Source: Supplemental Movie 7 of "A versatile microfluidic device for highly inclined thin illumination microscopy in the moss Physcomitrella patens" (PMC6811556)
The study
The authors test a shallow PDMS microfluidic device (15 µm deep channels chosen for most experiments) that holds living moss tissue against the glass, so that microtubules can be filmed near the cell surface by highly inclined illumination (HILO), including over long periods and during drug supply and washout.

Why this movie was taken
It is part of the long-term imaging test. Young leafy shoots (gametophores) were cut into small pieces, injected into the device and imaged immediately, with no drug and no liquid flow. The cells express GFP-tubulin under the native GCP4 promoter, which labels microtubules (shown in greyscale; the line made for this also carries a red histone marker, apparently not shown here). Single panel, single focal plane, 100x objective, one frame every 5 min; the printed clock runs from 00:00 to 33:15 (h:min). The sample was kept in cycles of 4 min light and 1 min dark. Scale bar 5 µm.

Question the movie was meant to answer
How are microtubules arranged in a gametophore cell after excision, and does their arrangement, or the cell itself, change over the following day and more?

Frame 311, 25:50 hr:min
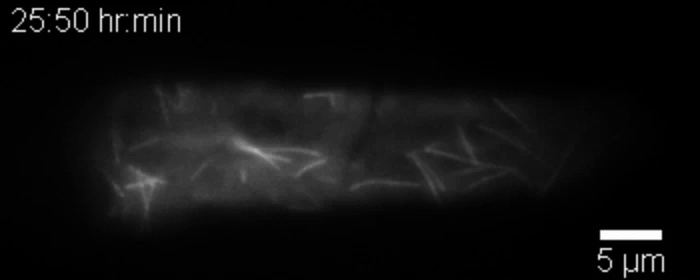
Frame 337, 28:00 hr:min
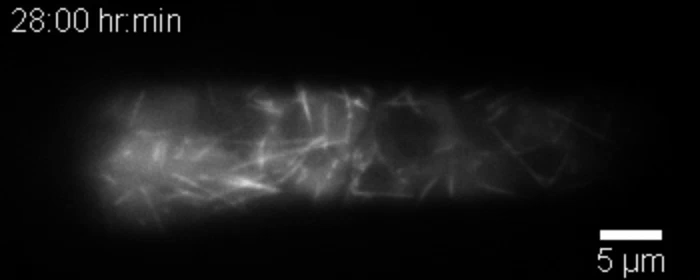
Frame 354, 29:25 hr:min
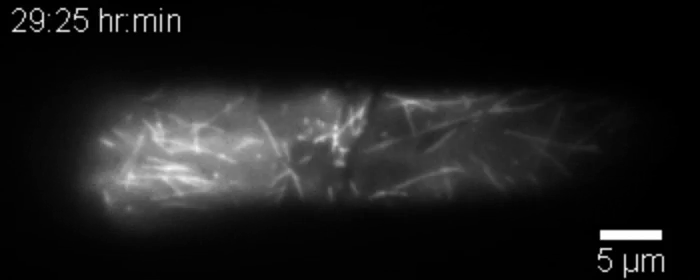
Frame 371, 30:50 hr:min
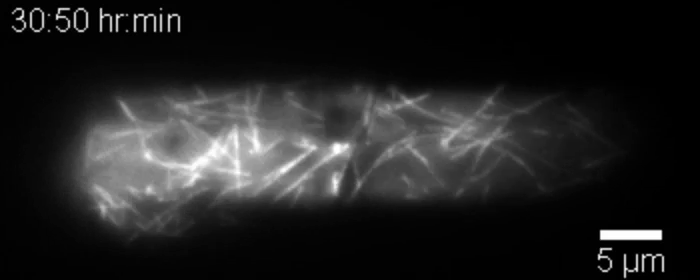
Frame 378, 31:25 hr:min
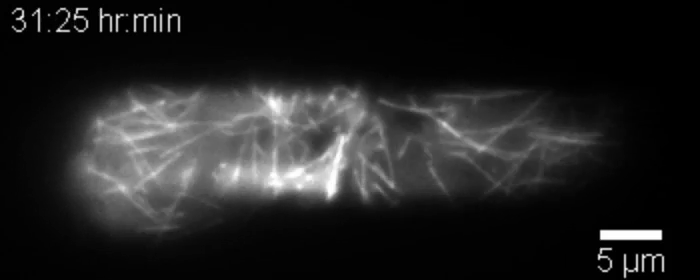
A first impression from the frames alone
A microtubule cluster sits during cytokinesis in the same corner that later bulges. Seen: at 25:35 the cortex is otherwise almost bare apart from the phragmoplast, yet a small group of crossing microtubules lies in one outer corner. A cluster is there again at 25:50. The same corner swells from about 29:25-30:50 and forms the flare by 33:15. The notes treat the bulge as lacking any early microtubule mark. Inference: a local site of nucleation or stabilisation, or a cortical domain, may mark the outgrowth site hours before the shape changes. One coincidence in one cell is weak evidence, and a curved corner could simply lie better in focus.

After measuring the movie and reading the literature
Does a microtubule tuft foretell the bulge?
In one dividing moss leaf cell, a tuft of microtubules stood out in two single frames near the end that later grew out; that end regained microtubules relatively early, but the tuft did not persist, and one cell cannot show that it marks or causes the bulge.

Limits first: this is one cell and one division, in one plane, every 5 min. The claim needs more cells and markers of polarity and nucleation, and the other movies cannot supply them.

A cut moss leaf cell loses nearly all cortical microtubules at about 25 h, builds a phragmoplast and divides. The first reader saw a tuft in the lower outer corner at 25:35 and 25:50 and suggested that it foretells the later bulge.

The tuft is real. The lower-left window leads twelve windows in 3 of 8 frames from 25:15 to 25:50, including both named frames (1.22 and 1.48). It does not sit there steadily: the signal drops to 0.19 and 0.10 between them, and the window leads in 0 of 9 frames afterwards. Nor was it alone. Filaments near the narrow end match it at 25:35 (15 against 14) and nearly at 25:50 (23 against 25), and a stronger star forms elsewhere at 25:55.

Some measurements favour the reader. Relative to their low pre-mitotic levels, left-end windows recovered most (0.71 and 1.08 against 0.09-0.36). Among 224 overlapping windows, one centred on the tuft is at the 95th to 100th percentile for these frames, and all 20 best normalised recoveries lie at the left end; by absolute contrast it is 65%, and the very best are elsewhere. The lower-left window also ranks high again later. These windows were chosen after seeing the tuft, and background signal is higher there (38.7 against 16.9 opposite).

The outgrowth is a broad advance of the end, about 4-5 um, skewed low. With the brightness-independent outline it peaks near 150-160 degrees, close to the tuft. Yet filament density and outgrowth correlate at 0.56 at 25:35, -0.54 in the next two frames, 0.06 at 25:50 and -0.77 after that.

I withdraw one point. I had read the end as advancing before division. Brightening alone can produce that shift, and a relative outline shows no pre-mitotic advance; sustained growth is clear only from about 29:10-30:20. Published isolated cells usually protrude before dividing (85 of 91), but this movie does not show it.

The source paper reports tip growth and a phragmoplast for this movie, but no such cluster in the text read; Fig. 3 ends at 24 h.

My reading: chance sampling of scattered microtubule return, about 60%; a bias from polarity already set, about 25%; a mark that specifies the bulge, about 8%. Cause is untested.

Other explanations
1) End bias from polarity already set (consequence, not cause), about 25%. For: left-end recovery and percentiles; faint filaments there at 300-302; moss growing tips have a microtubule overlap zone (PMC5944918); published isolated leaf cells usually start tip growth before dividing, 85 of 91 (PMC5432521). Against: this movie shows no outline advance before division; small baselines, windows chosen after the fact, no polarity marker.
2) Early mark that helps specify the bulge, as the reader suggests, about 8%. For: cluster direction matches the peak of outgrowth by relative outline; it precedes clear sustained advance (frames ~351-365, 29:10-30:20) by about 3.5 h. Against: not sustained, r -0.77 to 0.06 in the frames after 308 up to 316 apart from the single 0.56 at 308, other sites form filaments at the same time, one cell, no perturbation.
3) Focus or illumination alone, about 5%. For: haze difference. Against: sharp real filaments and left-end excess remains after background normalisation.
4) Gametosome-like organising centre, about 2%. Against: gametosomes are reported at prophase (PMC9072379); this is at the phragmoplast stage.

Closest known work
Nearest: PMC5432521 (opened): single isolated moss leaf cells reprogram; 70% of 98 protruded at 48 h, and tip growth usually preceded division (85 of 91). Same: the process. Differs: no microtubules in the passages read.
PMC3344888 (opened): leaf cells facing the dissected cells protrude; tip growth and cytokinesis at about 24 h. Same: process and timing. Differs: expression study.
PMC3212562 (opened): after cytokinesis in Arabidopsis, nucleation components gather at the outer edge of the NEW crosswall; edges shared with parental walls lacked noticeable enrichment. Same: post-division nucleation at edges. Differs: here the old outer end, with no nucleation marker.
PMC9072379 (opened): gametosome, a transient prophase microtubule structure setting spindle orientation. Differs: stage and role.
PMC5944918 (opened): microtubule overlap zone at growing moss tips. Differs: established tip.
Left as new: only a possible early return of microtubules at the future growing end during cytokinesis, in one cell.

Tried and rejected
Missing tests first: repetition in other cells, z-stacks, and polarity or nucleation markers cannot be done with these files.
Came out against me: the relative-threshold outline and brightness-scaling control remove my earlier claim that the end advanced before mitosis. The position control over 224 overlapping windows favours the left end more than the 12-window test did.
Rejected methods: maximum-gradient outline, unstable; densest-cluster search, caught the phragmoplast edge at 308; skeleton counts, missed faint filaments over haze at 300-302, so contrast measures were added. The relative outline also falls and wobbles with texture (118 to 94 px before mitosis, 116 at 308-320), so a small early advance is neither shown nor excluded. No p value is given because windows and frames were chosen after seeing the cluster.
Literature searches found no report of this; only openly licensed papers are covered.

